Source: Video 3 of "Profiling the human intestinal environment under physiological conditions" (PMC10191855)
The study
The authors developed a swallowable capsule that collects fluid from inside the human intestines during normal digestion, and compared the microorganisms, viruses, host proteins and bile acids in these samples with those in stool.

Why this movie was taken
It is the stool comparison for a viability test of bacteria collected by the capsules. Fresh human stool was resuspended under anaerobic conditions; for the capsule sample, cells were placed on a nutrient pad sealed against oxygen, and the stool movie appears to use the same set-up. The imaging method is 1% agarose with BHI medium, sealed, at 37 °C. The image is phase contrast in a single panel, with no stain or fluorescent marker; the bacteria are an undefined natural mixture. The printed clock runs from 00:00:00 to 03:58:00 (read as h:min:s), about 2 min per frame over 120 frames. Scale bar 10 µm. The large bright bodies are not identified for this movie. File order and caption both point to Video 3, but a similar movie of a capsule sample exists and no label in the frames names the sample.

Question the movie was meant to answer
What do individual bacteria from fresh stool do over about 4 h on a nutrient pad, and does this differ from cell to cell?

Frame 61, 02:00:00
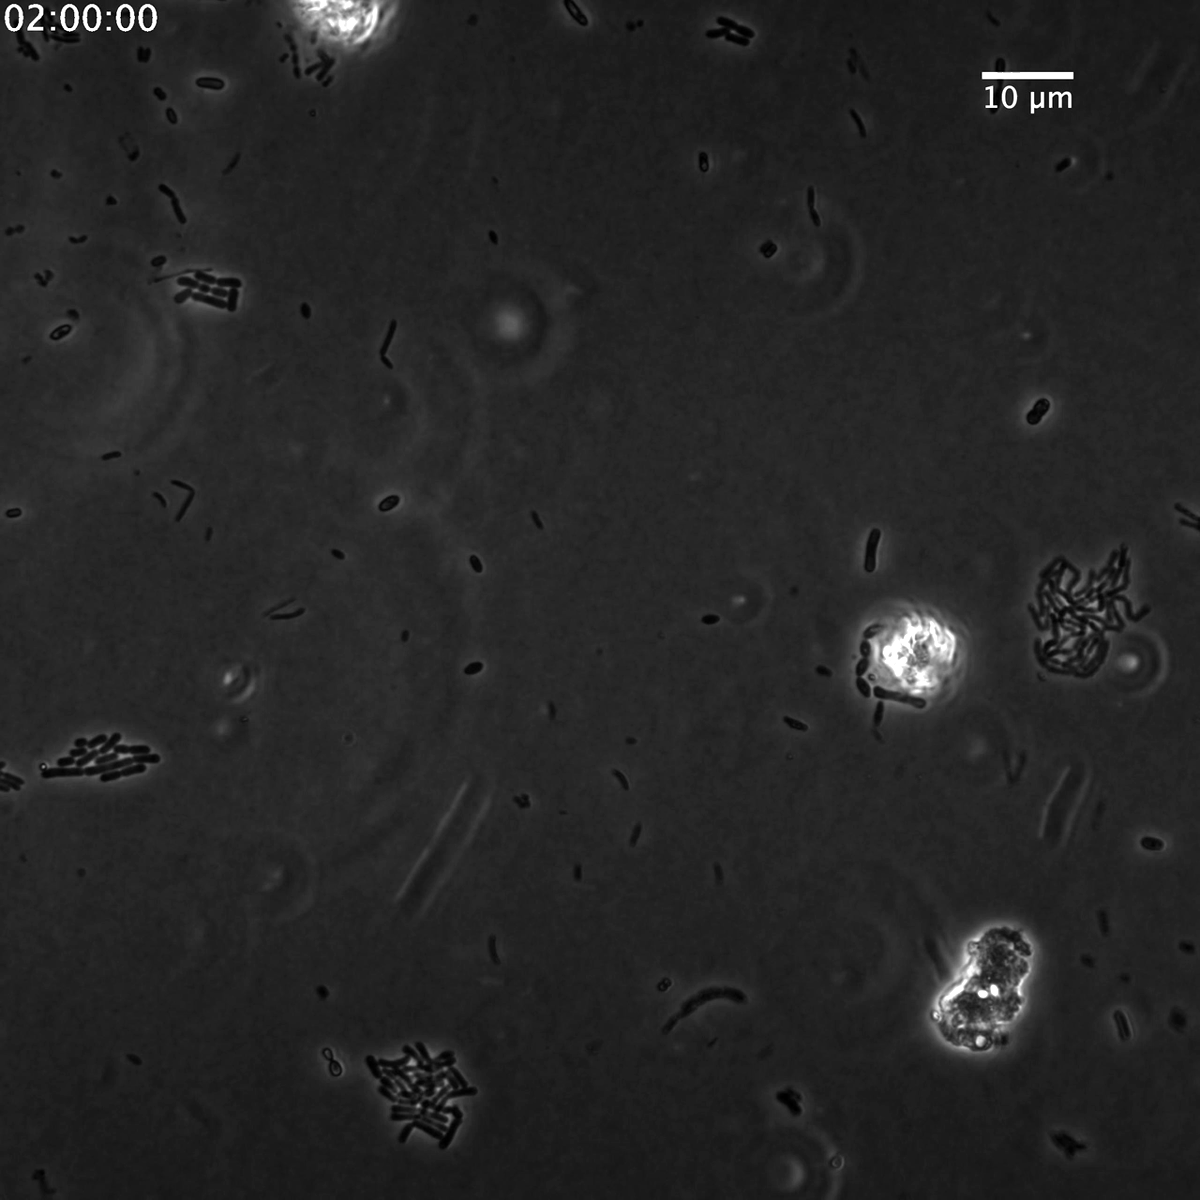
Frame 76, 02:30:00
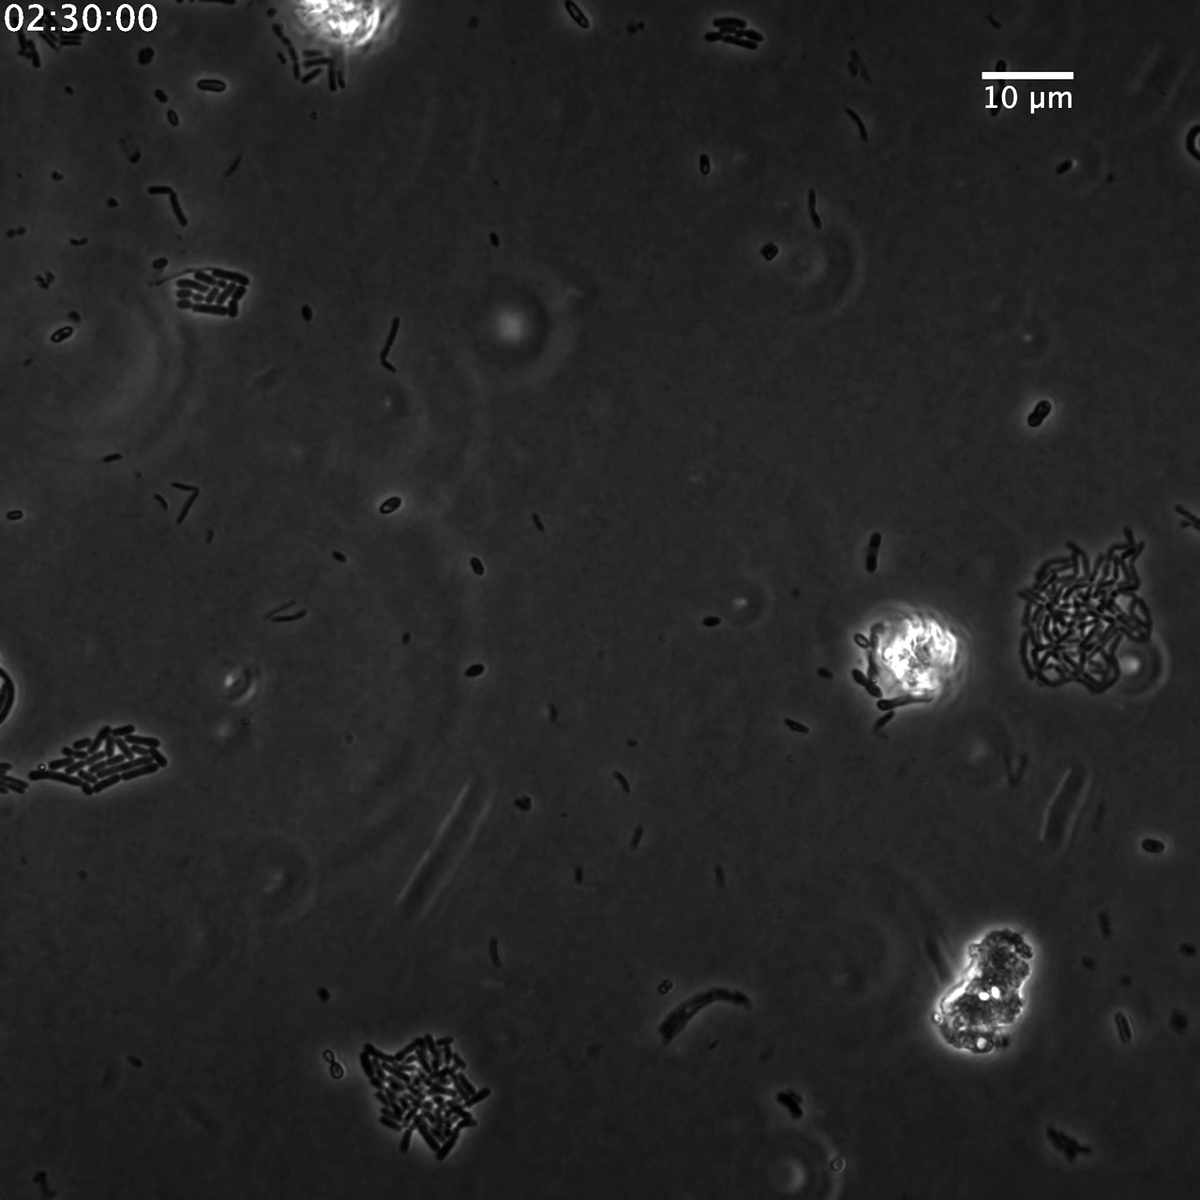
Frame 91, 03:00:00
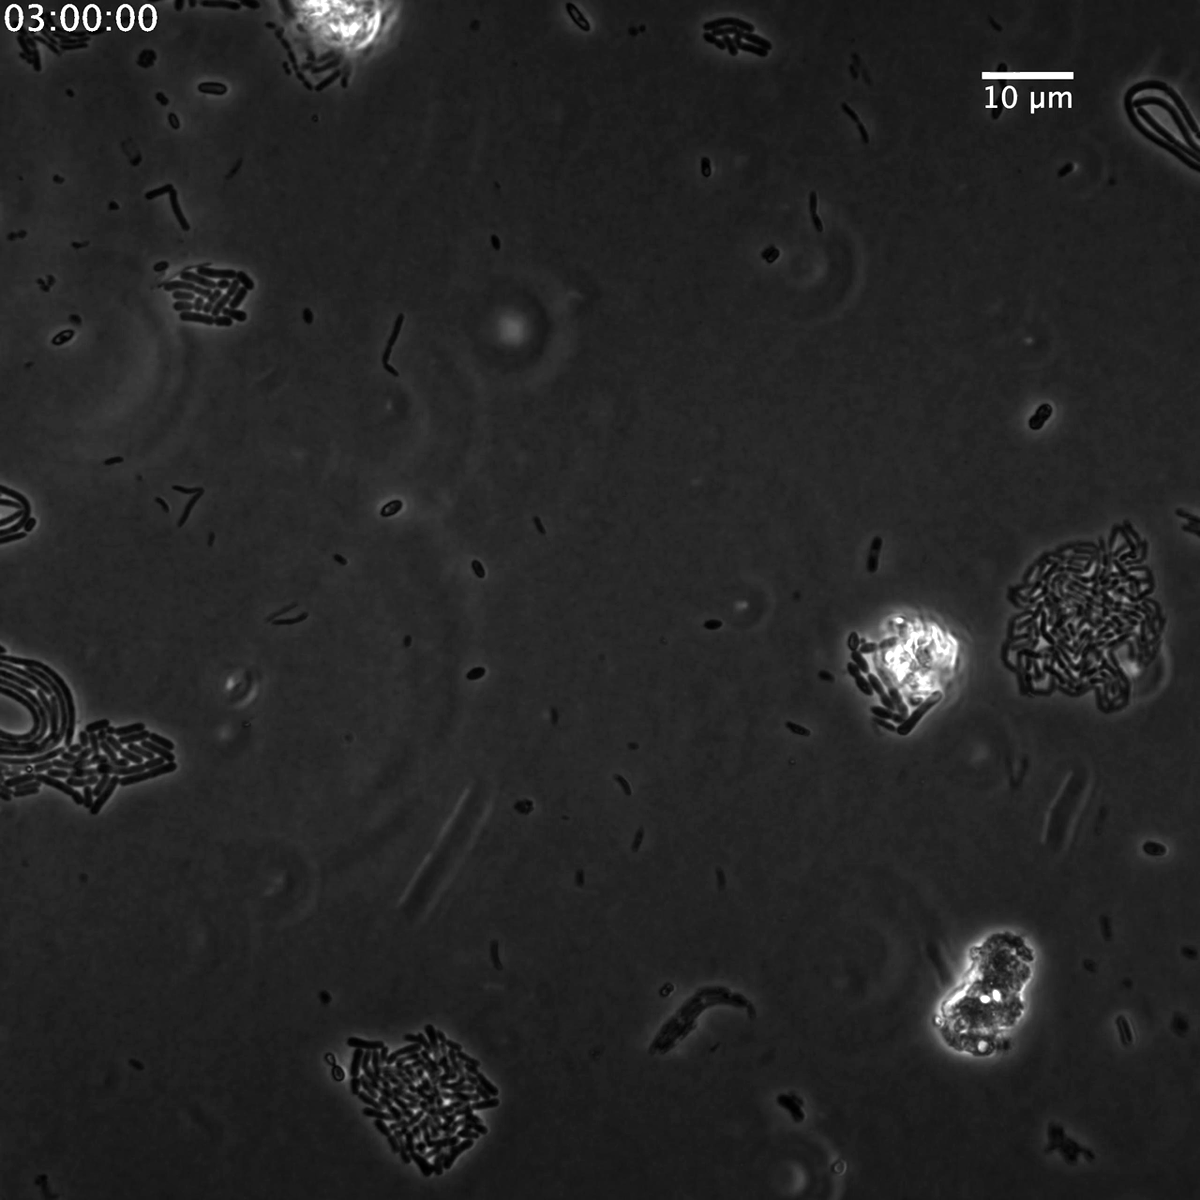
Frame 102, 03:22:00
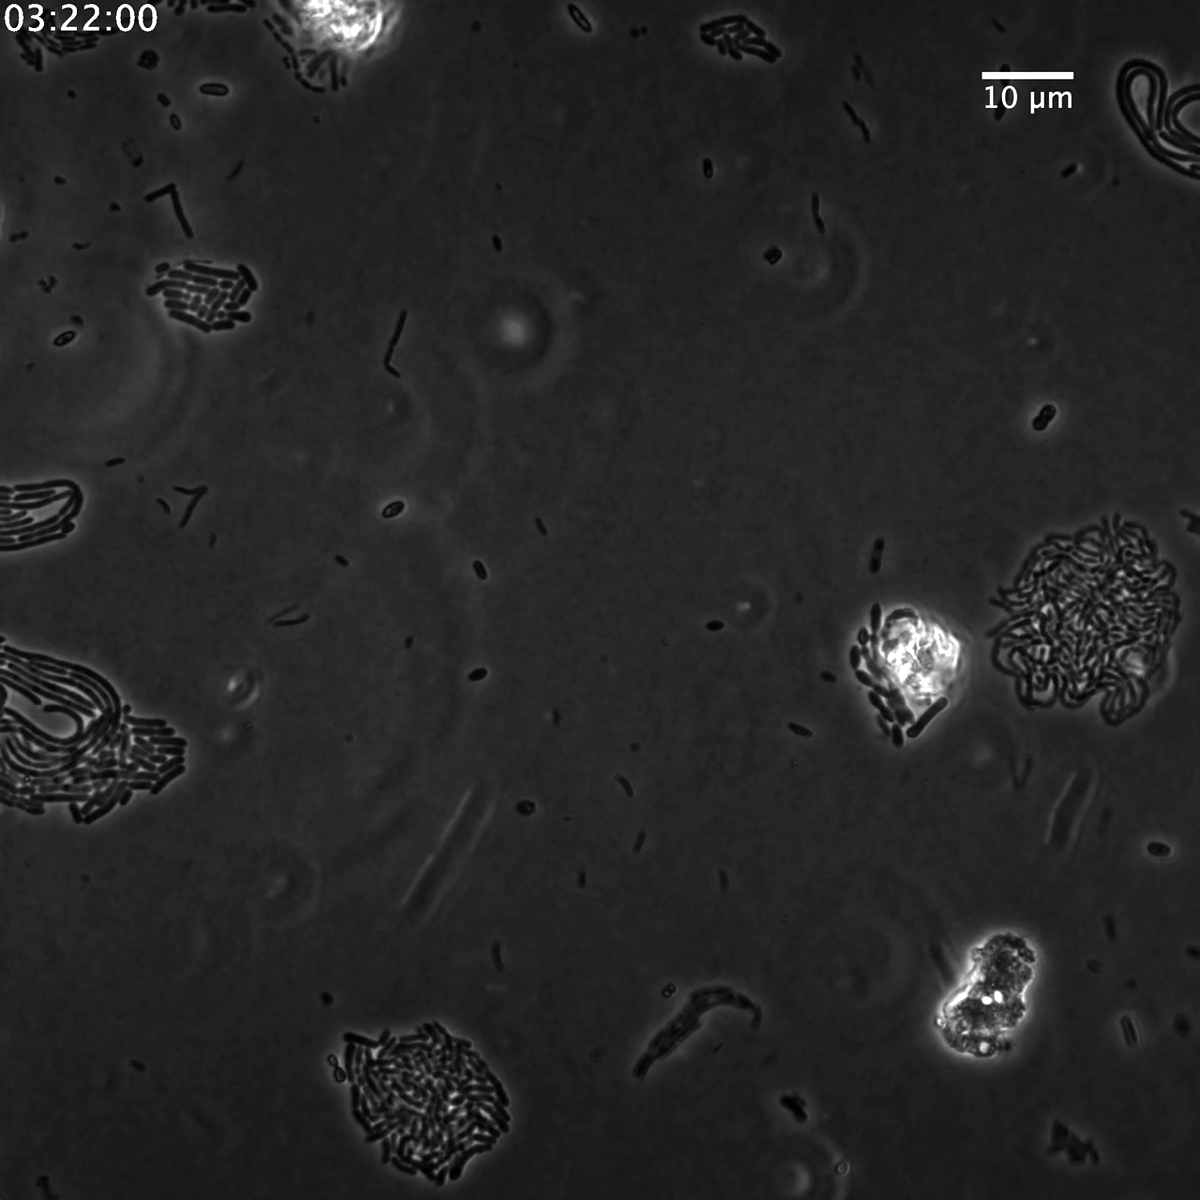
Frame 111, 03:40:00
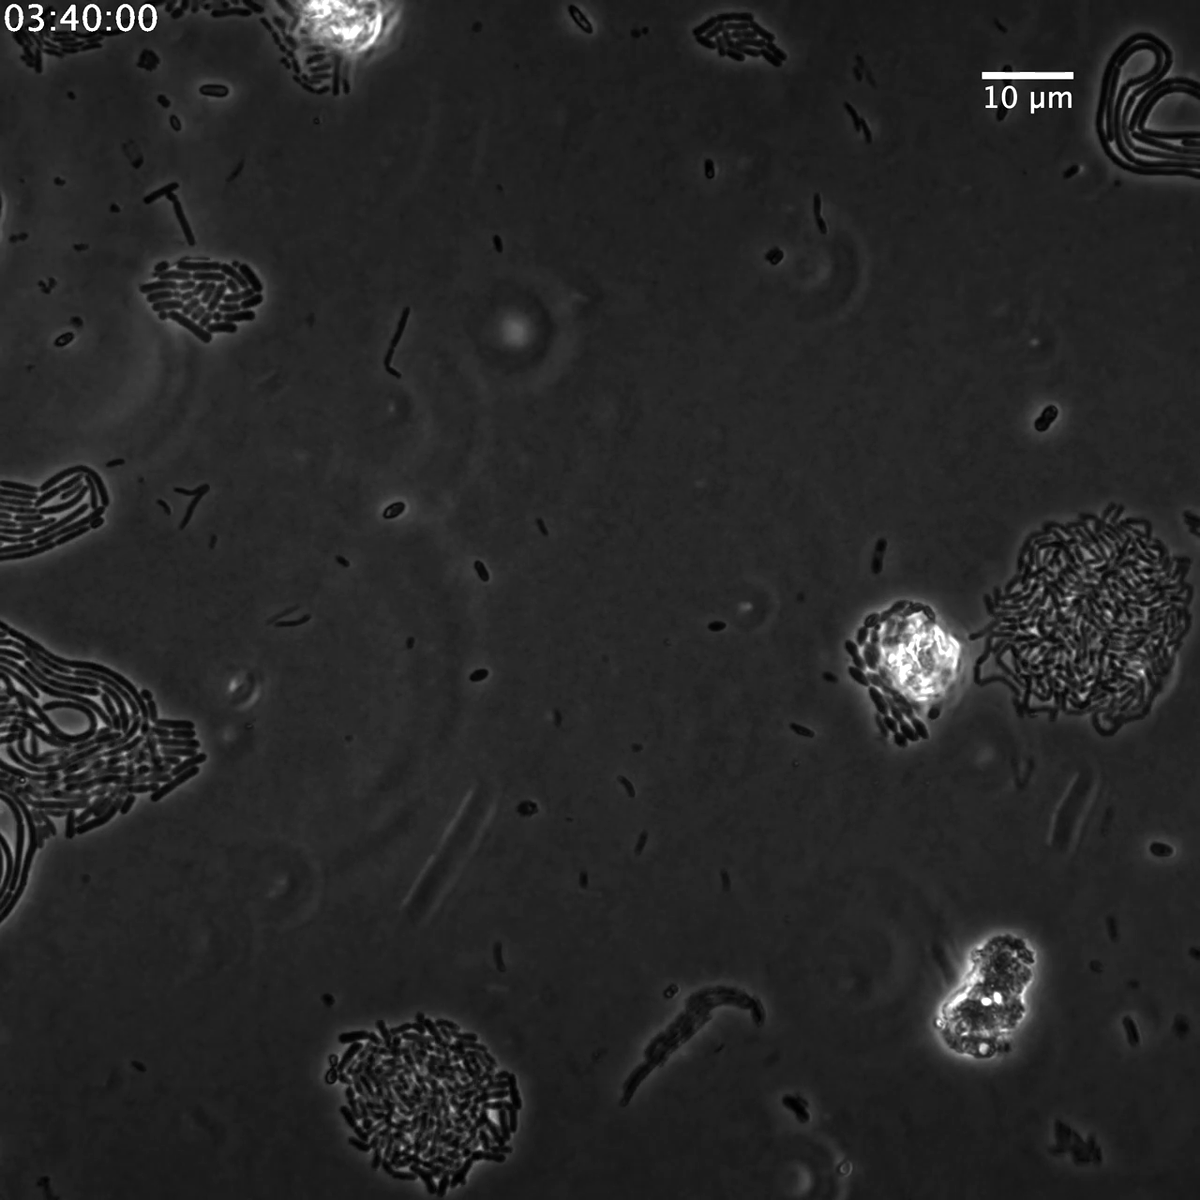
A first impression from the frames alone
Slow growers repeatedly form V, L, T and Y shapes. Three slow-growing units take angular forms: one rod becomes an L and then a T, another bends into an open angle, and a small group that starts as short curved strokes becomes a V and then a Y. The last is not described in the notes. Fast colonies nearby instead form rafts, discs or threads. Established knowledge: sharp V forms arise when daughters stay hinged on one side after division, as in snapping actinobacteria, and Y forms occur in branching gut genera such as Bifidobacterium. Inference: these units may be one related slow-growing group, which would link growth rate to taxon rather than to chance differences in lag. Shape cannot identify the taxon, and buckling of rods stuck to the pad could look similar.

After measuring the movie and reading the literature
Slow and fast gut bacteria fold while growing
Three slowly growing stool bacteria gradually bend into open-angle, T and Y shapes, but fast-growing neighbours and a fast chain in the companion movie also fold, so these shapes do not mark out one slow-growing group.

Three points cannot be tested in this movie: the force that bends the cells, the septum in the Y unit, and the taxon. What follows separates what is seen from what is inferred.

All three named units become angular. The T unit starts straight, constricts, folds at that point from 17 degrees at frame 55 to 84 at frame 97, and then slides along its sister to make a T. The L unit starts bending by frame 13, well before the quoted start, and settles near 55-61 degrees. The Y unit was misdescribed: it is one curved cell that sharpens to a V before its two ends come to lie side by side, while a short curved neighbour stays separate.

The bending is gradual in 3 of 3 units. No lasting step exceeds about 11 degrees, whereas an injected 40-degree jump is recovered by the same analysis. Actinobacterial snapping takes about 10-20 milliseconds. A small snap with slow later opening remains possible. The single Y is not a branch: its stem is about 1.05 µm wide against about 0.6 µm for the arms, and widens only as the ends meet.

The contrast with fast growers fails. Of four fast stool colonies examined, one bundle was followed folding to 65-70 degrees at a constriction, the right disc was full of kinks and Vs, and the bottom disc showed angular pairs in a partial view. The fourth, the left raft, mostly aligned in parallel, with one tilted daughter, so folding is not universal. In the capsule movie one fast chain folded gradually into zigzags and a V. Nor do the slow units share a rate: they double in 85, 165 and 170 minutes.

The likeliest mechanism, by inference, is buckling of lengthening cells against the pad, then sliding of daughter ends. E. coli daughters slide on agar, and polar adhesion with elongation favours buckling. Against it, a second constriction in the L unit stayed nearly straight, no septum is visible in the Y unit, and intrinsic curvature could explain that cell.

The source paper reports regrowth in stool and varied shapes, including branching, in a device sample; the passages and Extended Data Fig. 4 do not analyse these stool cells. What remains is another instance of a known behaviour, in unidentified gut bacteria. Interest is low.

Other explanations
1. Actinobacterial V-snapping. For: lasting sharp angles. Against: snapping takes about 10-20 ms, while 0 of 3 units shows a lasting step above about 11 deg and an injected 40-degree jump is recovered. A snap of under about 10 deg followed by slow opening is not excluded. About 6%.
2. True branching (Bifidobacterium-like). For: V/Y shapes in that genus (abstract); the paper labels branching cells in a capsule sample. Against: the single Y comes from one folding unbranched cell and has a double-width stem; the single T arises by sliding. Taxon itself is untestable. About 4%.
3. Growth by intrinsic curvature or one-sided wall growth, without pad resistance. For: the Y unit is curved from frame 1 and no septum is seen. Against: T and L start straight. About 13%, mainly for Y.
4. Drift, focus or compression. Against: the non-growing control does not change. About 2%.
A shared slow taxon is a separate question: L and Y double at 165 and 170 min, but T doubles at 85, and width and initial curvature differ.

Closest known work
Nearest: PMC5856753 (opened, passages). E. coli and P. aeruginosa: polar adhesion plus elongation favours buckling and repositioning of daughters. Same: folding then sliding. Differs: known strains, measured adhesion, rapid repositioning.
PMC2818839 (opened, passages): E. coli daughters slide side by side on agar (95.2% of 83). Differs: known fast species.
PMC4999543 (opened, passages): V-snapping in Actinobacteria; similar end shape, far faster.
PMC10191855 (source, opened, passages and figure): branching and varied shapes in a device sample.
PMC7143641 (abstract only): V or Y shaped Bifidobacterium isolates.
Left as new: only another instance, gradual folding in unidentified gut bacteria from stool; no new mechanism shown.

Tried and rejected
Snapping: no lasting jump in 0 of 3 units. Branching: stem width doubles in the one Y. Slow-only shapes: fast colonies and one capsule chain fold too. Early crops missed their targets (a check showed only the disc's lower edge). Fast-colony doubling times, about 48 min (bundle) and 55 min (right disc), are rough: filled areas fluctuate and fail late; the left-raft window was misplaced, so its area is unusable. The Y skeleton fails after about f97 as its ends merge. Capsule chain area 559 to 1711 px (f72-93) includes cell emerging from debris, so its growth rate is an overestimate.

